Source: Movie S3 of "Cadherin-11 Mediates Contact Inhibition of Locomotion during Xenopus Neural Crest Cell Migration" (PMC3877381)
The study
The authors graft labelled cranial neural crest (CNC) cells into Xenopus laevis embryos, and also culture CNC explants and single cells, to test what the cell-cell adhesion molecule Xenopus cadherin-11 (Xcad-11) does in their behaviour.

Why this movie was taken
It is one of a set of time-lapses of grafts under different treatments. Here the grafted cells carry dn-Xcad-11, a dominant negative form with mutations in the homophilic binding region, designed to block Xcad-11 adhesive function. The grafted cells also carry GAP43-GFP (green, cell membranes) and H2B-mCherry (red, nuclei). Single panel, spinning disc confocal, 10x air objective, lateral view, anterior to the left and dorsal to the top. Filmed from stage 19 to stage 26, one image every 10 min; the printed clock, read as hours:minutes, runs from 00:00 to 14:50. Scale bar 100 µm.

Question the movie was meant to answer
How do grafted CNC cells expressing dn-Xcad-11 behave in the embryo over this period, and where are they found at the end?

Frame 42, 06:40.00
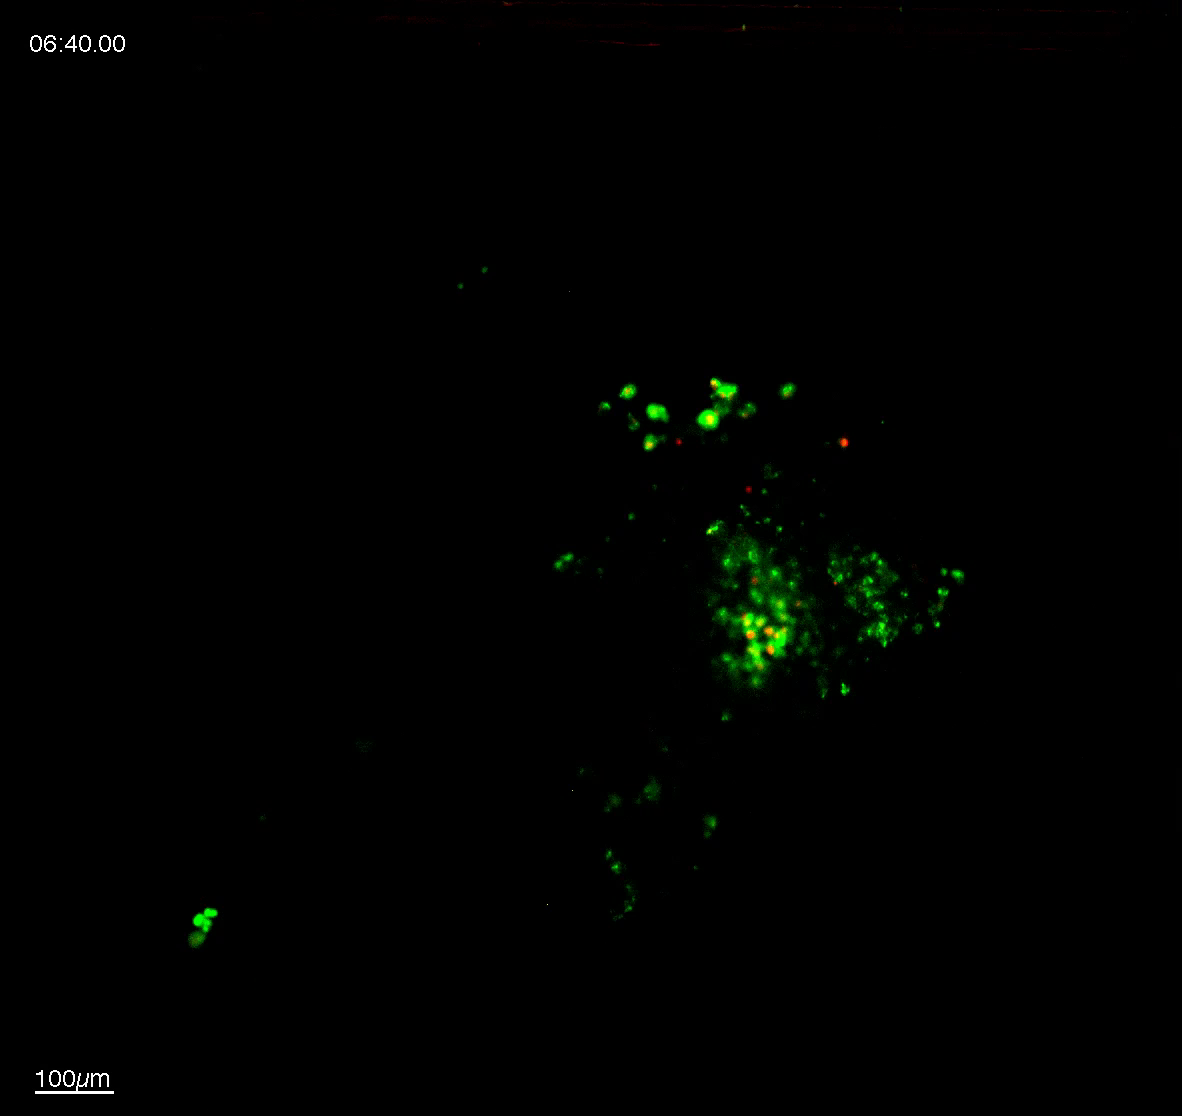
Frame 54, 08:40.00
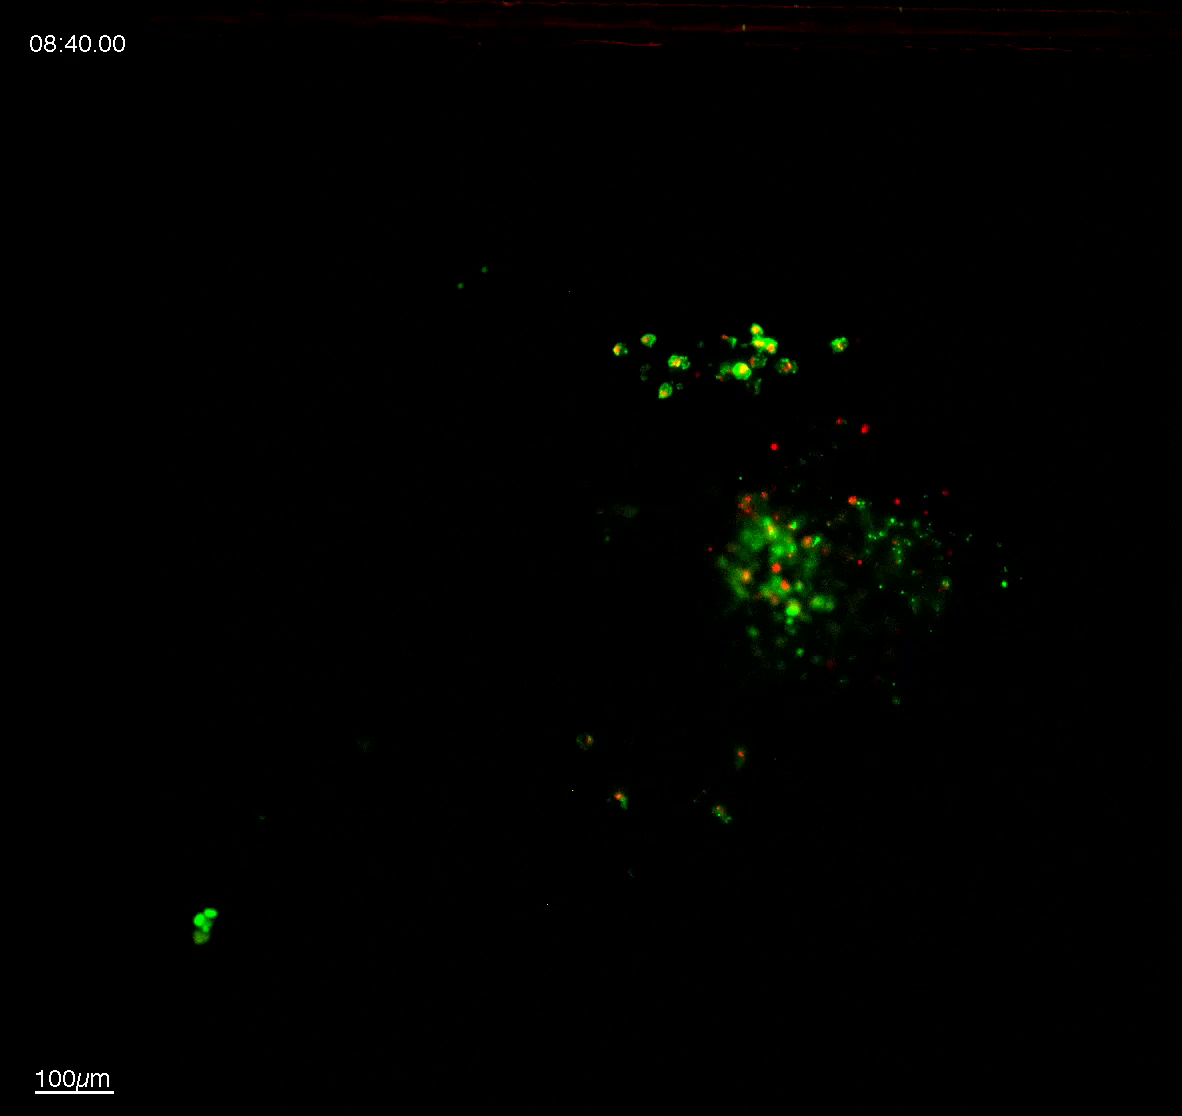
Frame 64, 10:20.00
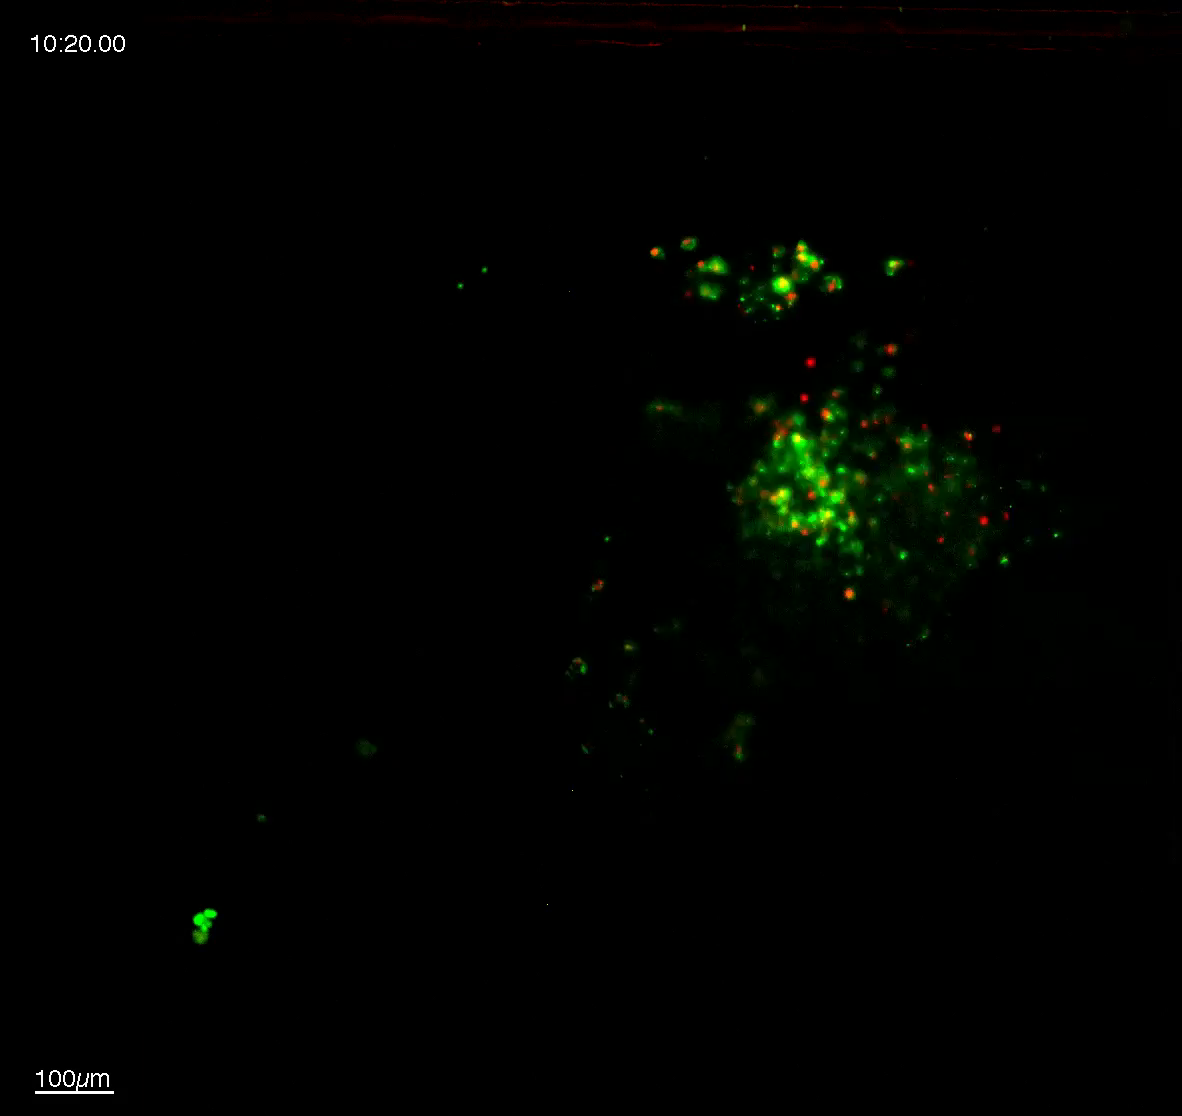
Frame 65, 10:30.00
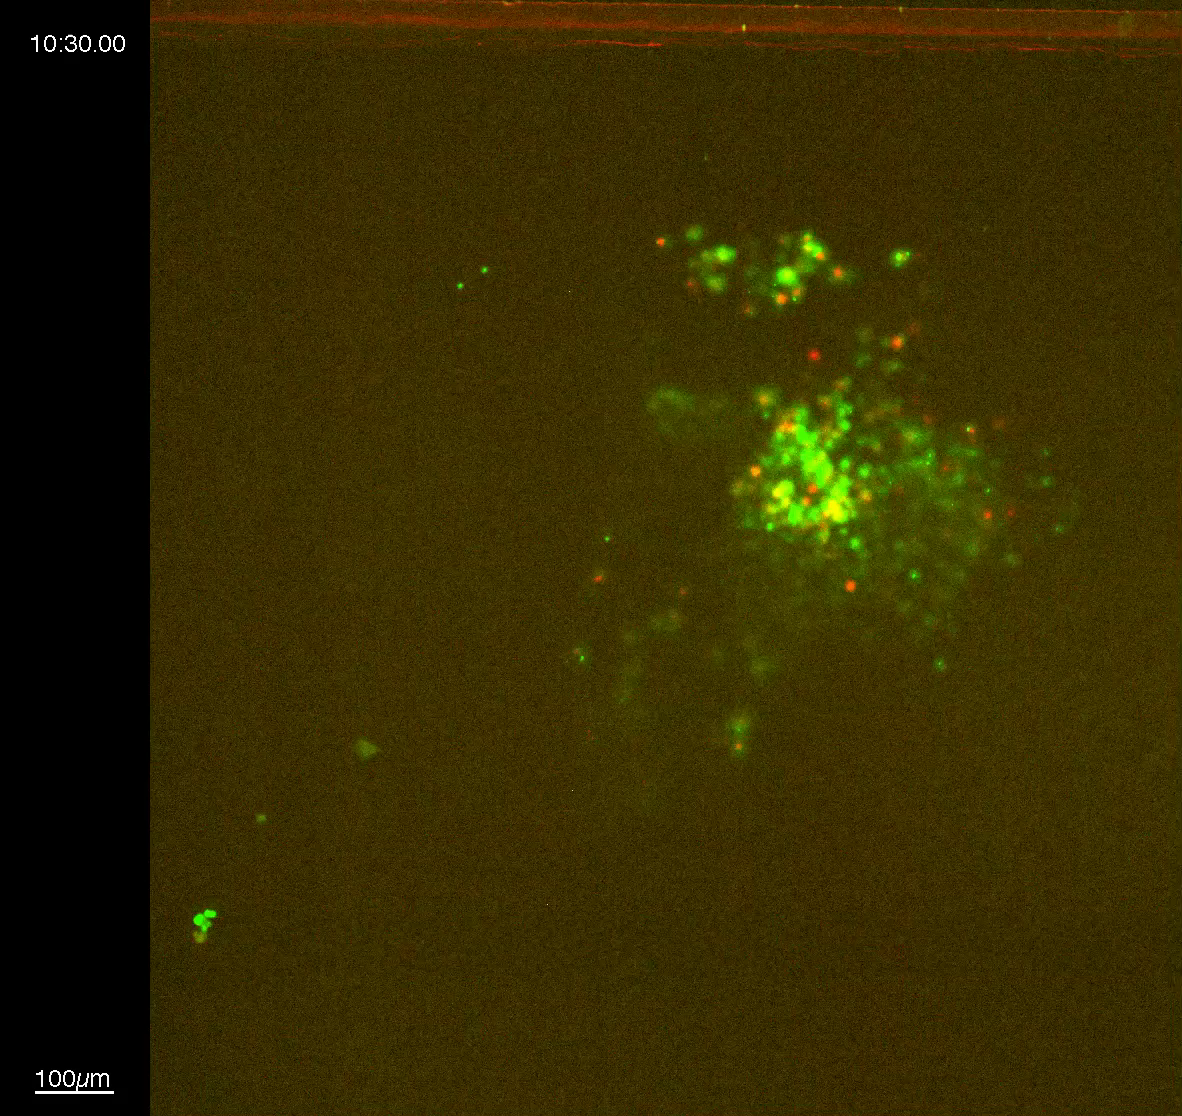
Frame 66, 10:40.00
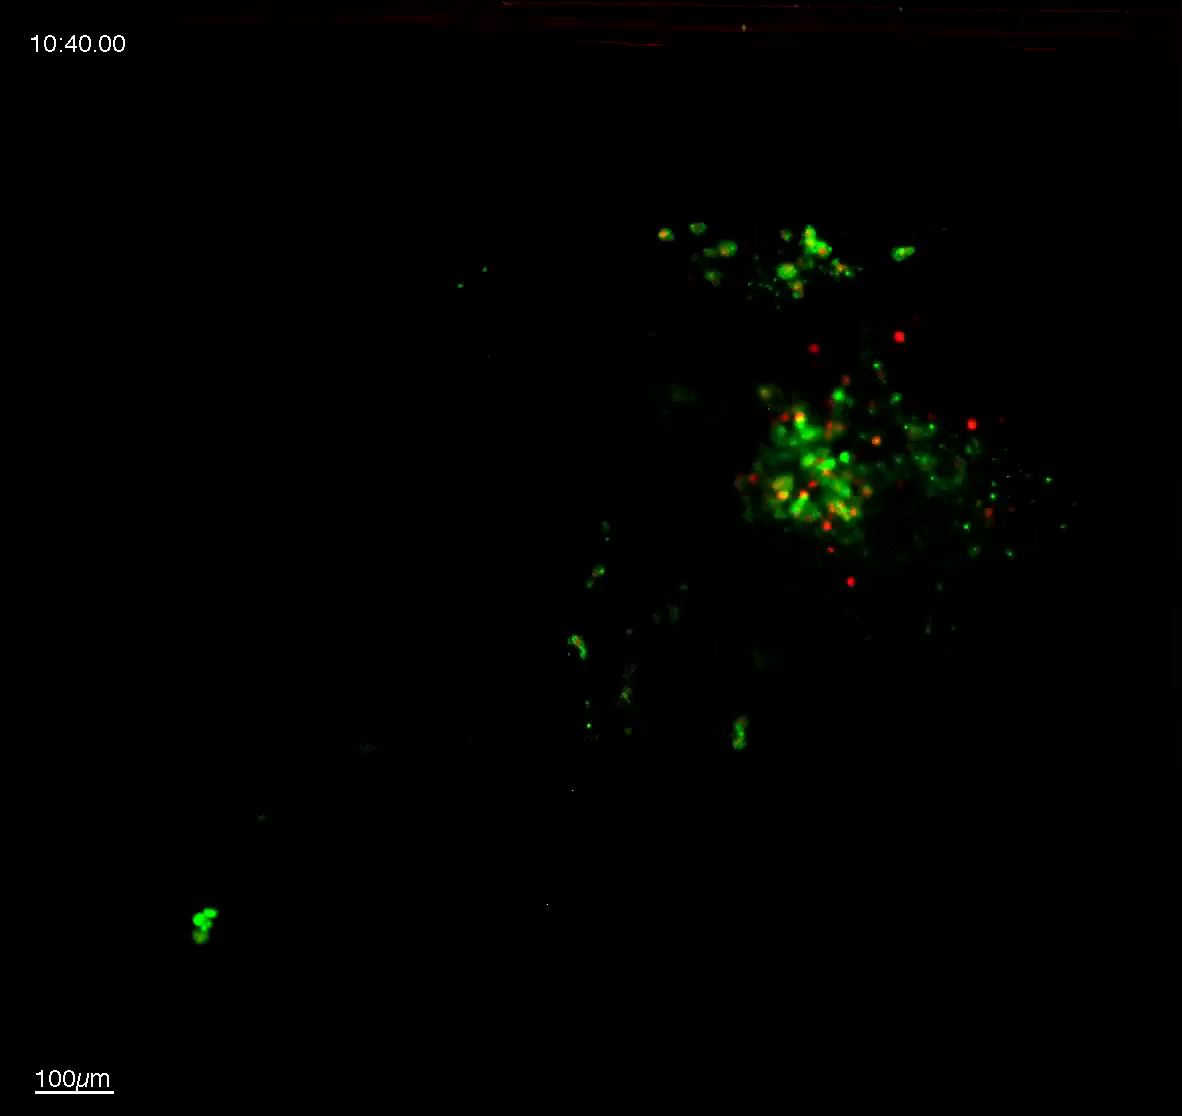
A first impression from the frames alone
The graft stays crowded although its adhesion was targeted, while a few cells separate completely. Seen: rounded cells remain packed in the core through 14:50, yet a minority lie isolated ventrally with no labelled bridge. Established: other cadherins act in crest, and contact signalling helps crest cells disperse. Inference: blocking Xcad-11 may leave the mass held by other adhesion, or remove the contact-dependent push that drives dispersal, giving crowding rather than scattering. Mosaic dose would explain two behaviours in one graft. Confinement by host tissue is an alternative.

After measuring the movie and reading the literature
Stalled crest graft with a detached ventral group
In one filmed frog graft carrying a blocked form of cadherin-11, most neural crest cells stayed in a broad mass that spread without forming streams while a small ventral group became separate early; the paper already shows this layout and one graft with a different block resembles it, but the cause was not tested here.

What could not be tested comes first. The graft movies carry no readout of mutant dose, junction proteins or arch identity, and this core was never released from its host. The reader's mechanisms, and mine, are therefore inference.

The two-part layout is seen. At the end 69-85% of green signal lies in one mass and 8-13% below it in pieces. The ventral group is separate in 75 of 77 usable frames at one linking distance and 67 of 77 at a stricter one. The last frame fails the stricter test, and no bridge is visible. Separation begins well before the reader's frame 42: both settings agree from frame 10 to 19, while the first frames show only a dim wisp.

'Stays crowded' is only partly right. The mass widens over the movie, in part because tissue comes into focus. Its local occupancy rose until frame 70, then fell to the lowest end value of the four grafts. A dense dorsal core also remains in wild type. Wild type differs by its continuous streams, but at the strictest setting it too breaks into pieces, with 8-11% below its core.

One of three other graft movies, Dsh(DEP+), has a similar layout, though its ventral cells appear later. The morphant keeps its mass and releases almost none. Because Dsh(DEP+) blocks PCP signalling and is not an adhesion mutant, impaired contact signalling is my leading reading, at about even odds. The paper's collision plots, 10 per condition, point the same way.

Culture gives a mixed answer. In the one dn explant opened, detached objects rise from 0 to 12, all irregular at the end, against 1 round object in the wild-type red explant. Yet 87% of the dn explant stays one mass. Residual adhesion is not excluded, and the reader's refuting test is not met. Confinement may contribute. Mosaic dose is untestable.

The source paper already prints this. Fig 2C shows the mass, the separate cells below the eye and one long ventral track; Fig S2C shows the layout later; the text reports incomplete migration in 55% of 71 grafts and explains it by lost contact inhibition. For N-cadherin, faster dispersal in culture alongside a need for the right level in the embryo is published (PMC2913244). What is left is the timing of the separation in one embryo. Interest is low.

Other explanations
(a) Residual adhesion (N-cadherin or other): about 18%, raised from 8%. For: 87% of the dn explant stays one mass in culture without host tissue; N-cadherin sits at crest contacts. Against: 12 detached irregular objects in that explant; the mass widens and ends with the lowest occupancy of four grafts. The reader's refuting test, free dissociation of the core outside the host, is NOT met: shedding is partial and it is a different explant.
(b) Host confinement: about 17%. For: dn cells shed outward onto open substrate. Against: wild-type crest streams out of the 1 control graft, so confinement alone is insufficient.
(c) Mosaic mutant dose: about 8%, untestable; dn is untagged and tracers do not report it. Weakly against: escapers start together as one clump.
(d) Graft size, injury or delay: about 7%. For: this graft starts with 5,698 px foreground against 43,166 in wild type, partly focus. Against: the paper's stage 33/34 graft has a similar layout.

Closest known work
Nearest: PMC3877381 (source, opened): same movie, same layout in Fig 2C and S2C, same CIL explanation. Left as new: only the timing and numbers of the separation in one embryo.
PMC2913244 (opened): N-cadherin morphant crest disperses quicker than controls in culture and overlaps neighbours; N-cadherin level must be right for migration in the embryo. Same split between culture and embryo, different cadherin.
PMC5536867 (opened): blocking PDGF signalling, which lowers N-cadherin, reduces dispersion in culture and migration in the embryo; no two-part graft in the passages read.
PMC12083869 (opened): states that CIL contributes to dispersion and direction and that tissue confines crest.
PMC4786774 (opened, keyword passages only): abstract gives cadherin-11 a cell-substrate role; nothing on this graft found.
Abstract only: PMC4893160 (no leader cells needed in chick and zebrafish cranial crest), PMC4552721 (E- to N-cadherin switch and CIL). Unavailable: PMC2701577.

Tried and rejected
Earlier draft claims withdrawn: that the dn explant 'comes apart' (87% stays together); that the reader's refuting test is largely met; that separation is established at frames 2-5; that 'packed' fits this graft least at all times (occupancy peaked at frame 70).
Nearest-neighbour spacing: uninformative (12-18 px in all four grafts, resolution-limited). Roundness in the graft: not measured, GFP saturated. Core-to-escaper dose: impossible. Positive control for linking: wild-type streams recovered at 12 px (core 0.92-0.98), MO ventral cells 0.000-0.002; but at threshold 20 and 6 px linking wild type fragments like the mutant, so the contrast depends on setting. S5 ends at 4 h 57 min and S7 at 6 h 43 min; compared near 4-5.5 h (frames 80-100), dn red has 9-11 detached objects against 1.

